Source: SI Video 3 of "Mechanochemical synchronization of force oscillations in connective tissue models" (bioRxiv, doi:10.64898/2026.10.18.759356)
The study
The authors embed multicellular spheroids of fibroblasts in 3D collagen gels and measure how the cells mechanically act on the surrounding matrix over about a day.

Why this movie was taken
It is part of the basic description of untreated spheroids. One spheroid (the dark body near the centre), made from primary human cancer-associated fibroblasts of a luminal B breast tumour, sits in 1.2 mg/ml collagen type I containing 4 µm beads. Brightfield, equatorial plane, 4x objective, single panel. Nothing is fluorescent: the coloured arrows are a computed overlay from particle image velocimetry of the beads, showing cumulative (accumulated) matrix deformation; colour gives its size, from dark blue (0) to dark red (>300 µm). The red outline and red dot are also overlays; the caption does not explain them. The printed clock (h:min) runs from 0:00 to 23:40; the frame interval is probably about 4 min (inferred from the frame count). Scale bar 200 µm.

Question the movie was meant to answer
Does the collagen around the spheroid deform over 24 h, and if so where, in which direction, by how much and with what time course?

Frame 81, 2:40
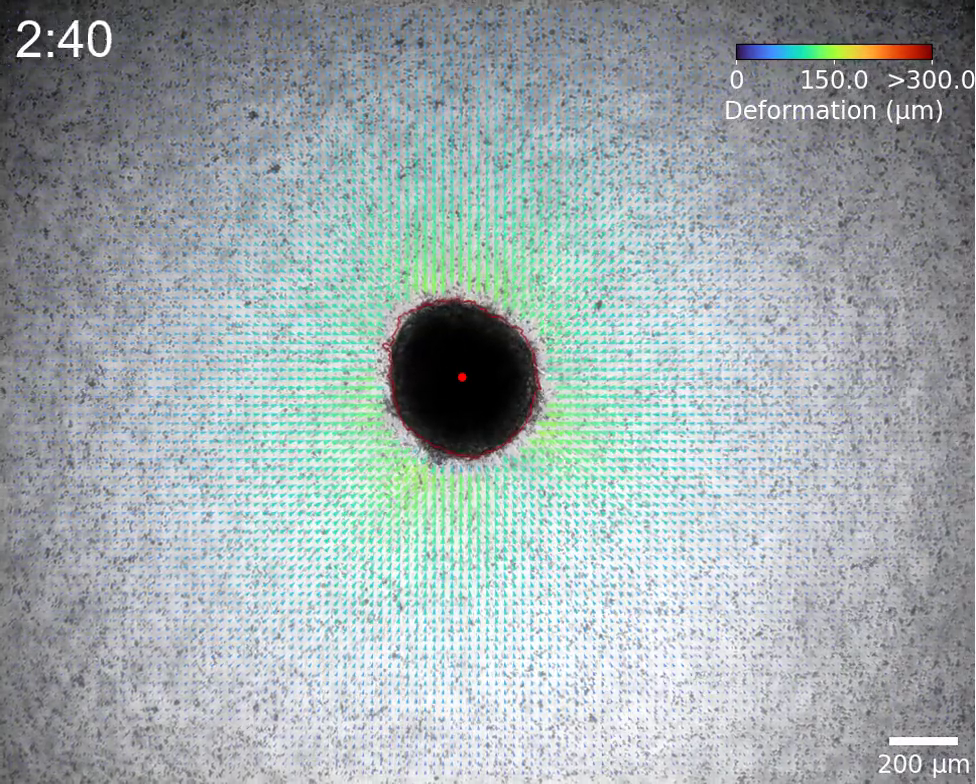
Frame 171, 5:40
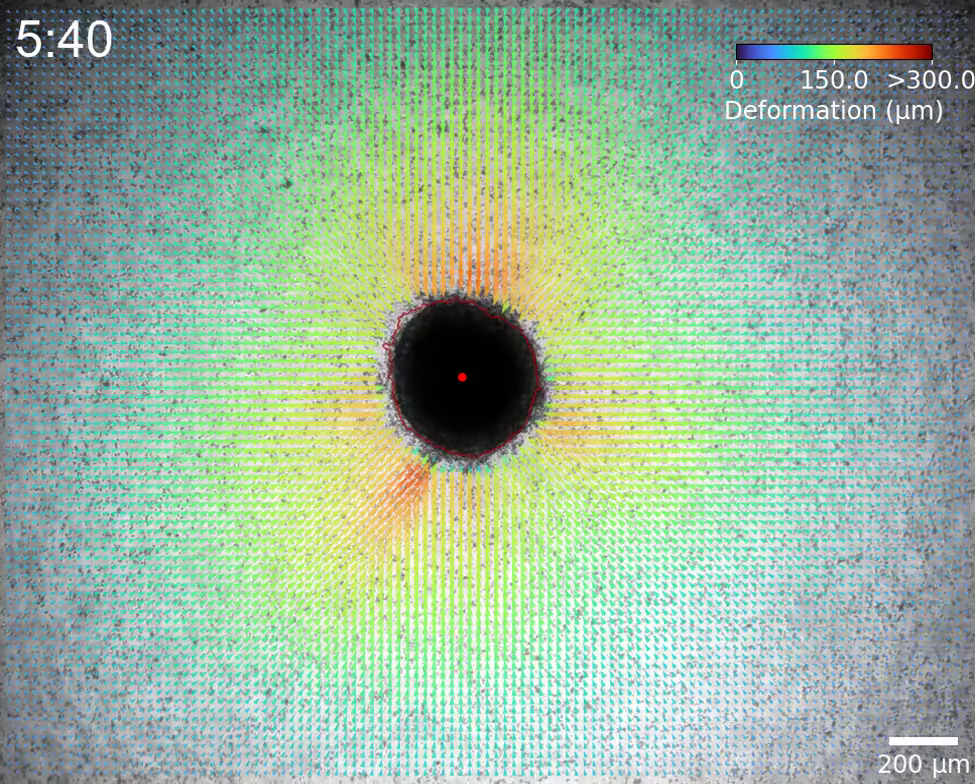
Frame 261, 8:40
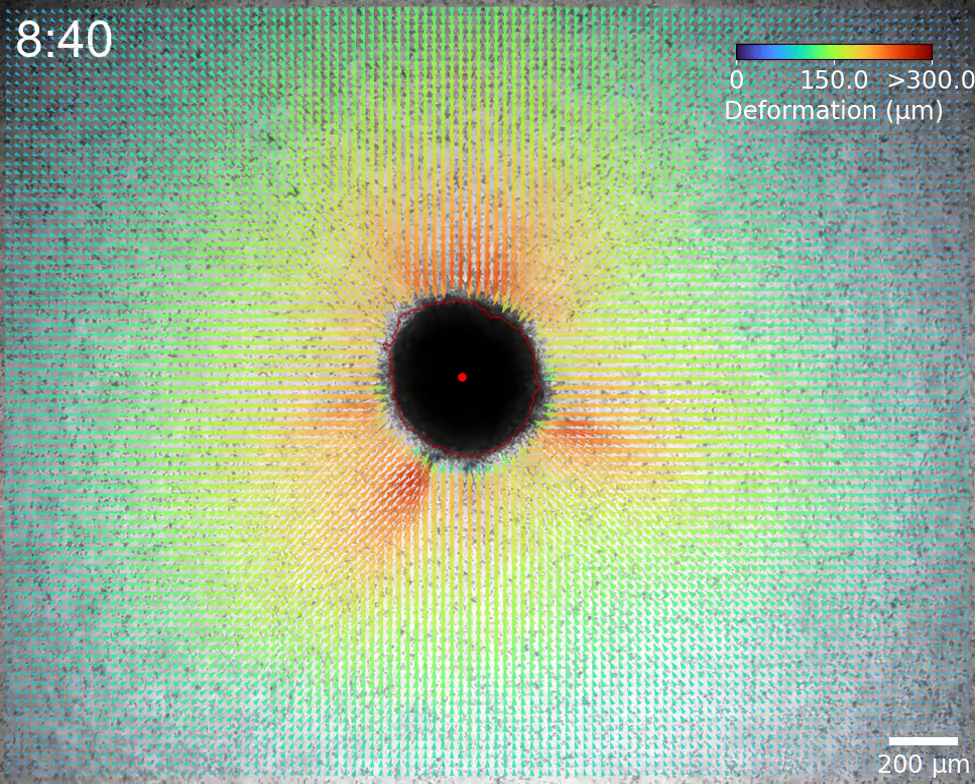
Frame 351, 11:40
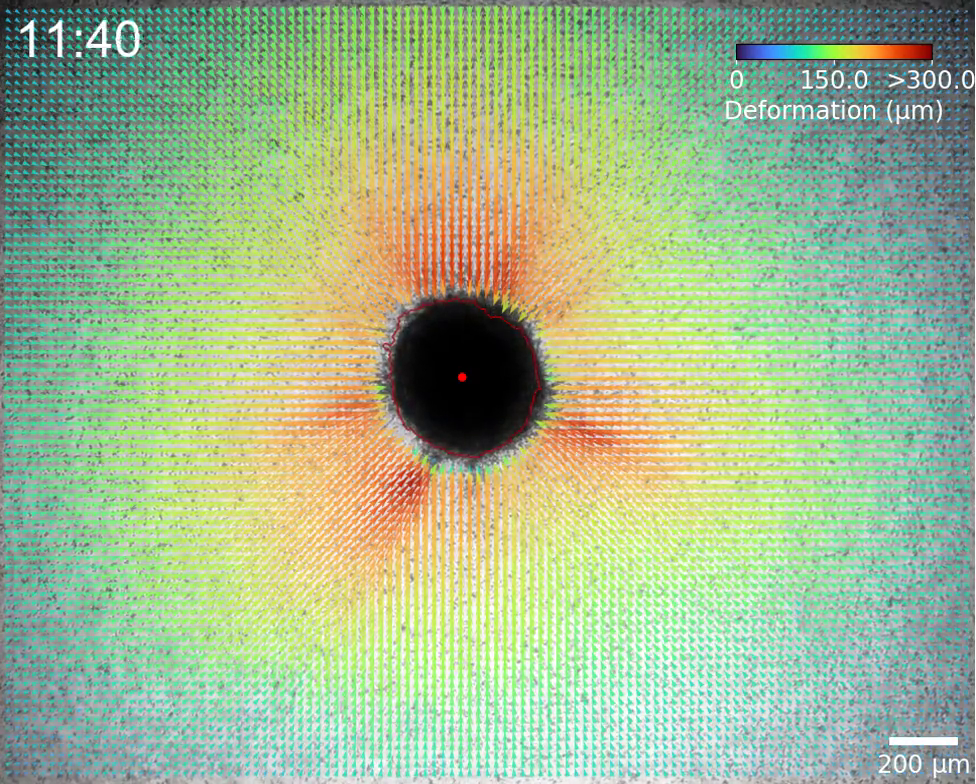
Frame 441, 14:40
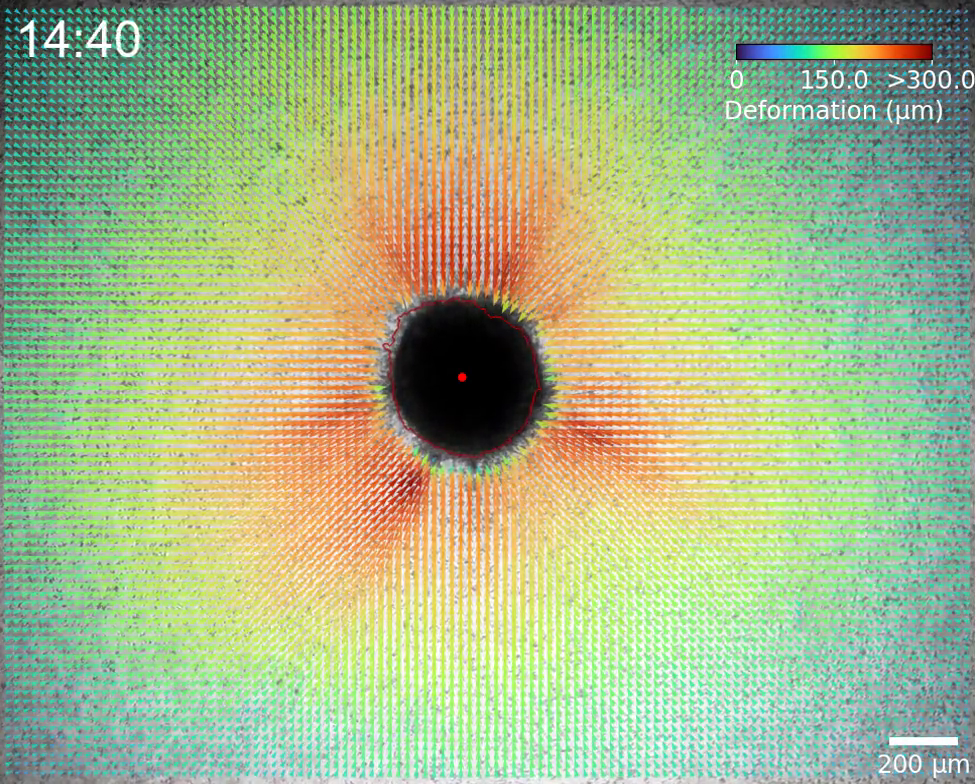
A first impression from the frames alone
Fibroblast spheroid pulls in a sawtooth rhythm: fast release of the whole gel, slow re-haul, about 50 times in a day. By the notes' bead tracking, faint stalls from about 1:00 become clear outward slips of 2-4 µm lasting about 5 min, then a 15-20 min re-haul, every 16-40 min, together on all sides. The contact sheets are too sparse to show single pulses. Known: luminal B breast cancer spheroids twitch with similar timing (PMC7192581), so seeing it here in fibroblasts from a luminal B tumour is the unexpected part. Inference: many cells relax contraction together, through a shared signal or by feeling each other's tension through the network. A rival must be excluded: the spheroid lies close to the field centre, so a cyclic focus, magnification or temperature change could also give radial motion on every side. The sawtooth shape and growth of the slips after the first hours argue against it, but not decisively.

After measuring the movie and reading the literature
Fibroblast ball releases and re-pulls its gel rhythmically
A ball of human tumour fibroblasts hauls in the collagen around it, and about every 28 minutes lets it slip back by about 2 micrometres on all sides before pulling again; the motion is real and comes from the cells, and it is the main result of the source paper.

Three tests could not be run or did not help. There is no cell-free gel among these movies; fitting the centre of each pulse was too imprecise; and in this movie the radial test for an optical artefact is weak (31 of 49 slips favour the spheroid). The case for biology therefore rests mainly on the companion movies.

The spheroid pulls collagen toward itself all day, but not smoothly. I count 49 episodes in which the gel slips back outward, in all four quadrants in 49 of 49. They come every 28 min (middle half 24-32), each slip is about 2 µm within one or two 4-min steps, and about 20 min of pulling more than recovers the loss. The authors' coloured arrows shrink with them (r = 0.91). The first reader's description holds, with slips nearer 2 than 4 µm.

Could focus, magnification or temperature cycles mimic this? In SI Video 1, which has no arrows, 51 of 51 slips weaken with distance and fit a spheroid-centred field better than a magnification change. Two spheroids 1.6 mm apart in one field share only 13 of 46 slips in the same step, above the 5.4 expected by chance but far from all; a pair 0.8 mm apart shares 25 of 32. The tracker finds 46-50 slips in three collagen gels and 0-2 in GelMA and Matrigel, though spheroids there hardly pull at all. With ERK-pathway inhibition 58 large slips become 10 small ones while pulling continues. In all, 9 of 9 untreated collagen spheroids measured pulse. This does not cover every culture: the paper shows some CAF batches with intervals near 1000 min.

Synchronous relaxation and re-contraction is thus seen; its trigger is not. Slip size follows the preceding haul in one spheroid but not another. The paper's calcium, gap-junction, Piezo1, FAK and ERK experiments bear on cause; I tested none except the ERK movie.

None of this is new. It is the title result of the preprint: the sawtooth, its 30-min interval, its shape and in-out maps are in Fig. 1c-d and text, and the interval of about 28 min in this collagen in ED Fig. 8. The group described 'collective twitching' of luminal B spheroids in 2020, in cells called 'mesenchymal' and grown in the same basal medium, so the supposed switch to fibroblasts is probably a renaming (inference).

Verdict: real, cell-driven, already reported; low interest as a discovery.

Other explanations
1. Cyclic focus, magnification or temperature: below 2%. Against: SI Video 1 51 of 51 fit a spheroid-centred field better; distant pair in one field coincide in 13 of 46 slips, against 25 of 32 for the close pair (a global cycle should give nearly all in both); other-gel panels silent. For or undecided: main-movie radial test only 31 of 49; the pulse-centre fit in main (475±4, 372±4) lies between spheroid (462,377) and frame centre (488,392), and in SI Video 1 matches the spheroid in x only; no cell-free gel. The distant pair's coincidence is above chance in the same step (13 v 5.4 expected) but not clearly within one step (21 v 16.1, p = 0.07), fitting weak coupling.
2. Overlay or PIV artefact: below 1%; present in overlay-free SI Video 1.
3. Passive stick-slip or tearing at a load threshold: about 3%. For: main slip size follows preceding haul (rho 0.57) and weakly preceding interval (0.30). Against: SI Video 1 does not (-0.26 and 0.00); SI Video 7 caption says no visible rupture; calcium and ERK dependence.

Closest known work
PMC13738475, the source preprint (found in a check, read by DOI): the same finding with mechanism.
PMC7192581 (opened), nearest earlier paper: same assay; 'collective twitching' of 4000-cell primary luminal B spheroids after 2 h, about 15 min contraction and 5 min relaxation, radially symmetric, 2-20 µN. It calls the luminal B cells 'primary breast cancer mesenchymal cells', in Epicult medium; the preprint isolates its CAFs as in ref 26, apparently this paper. So 'fibroblasts, not cancer cells' is probably a renaming of similar cultures (inference; identity unproved).
PMC3653915 (opened): myofibroblast calcium oscillations of 65-84 s with sub-µm contractions; far faster, single cells.
Left as new after these: nothing about the rhythm itself.

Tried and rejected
Pulse-centre fit as optical-axis test: too imprecise. Radial profile in the main movie: weak after 8 h; the claim now rests on SI Video 1. Load-threshold correlation: inconsistent. A first control script gave no output and was rerun in parts. Every second or third frame was used, so durations are quantised. In SI Video 13 the burned-in clock and plot axis disagree (26:57 v about 17.25 h), so I give step coincidence, not minutes. SI Video 9 compares gels, one spheroid each; those gels also move little overall, so silence there may reflect weak pulling. Healthy-fibroblast SI Video 2 was not opened.

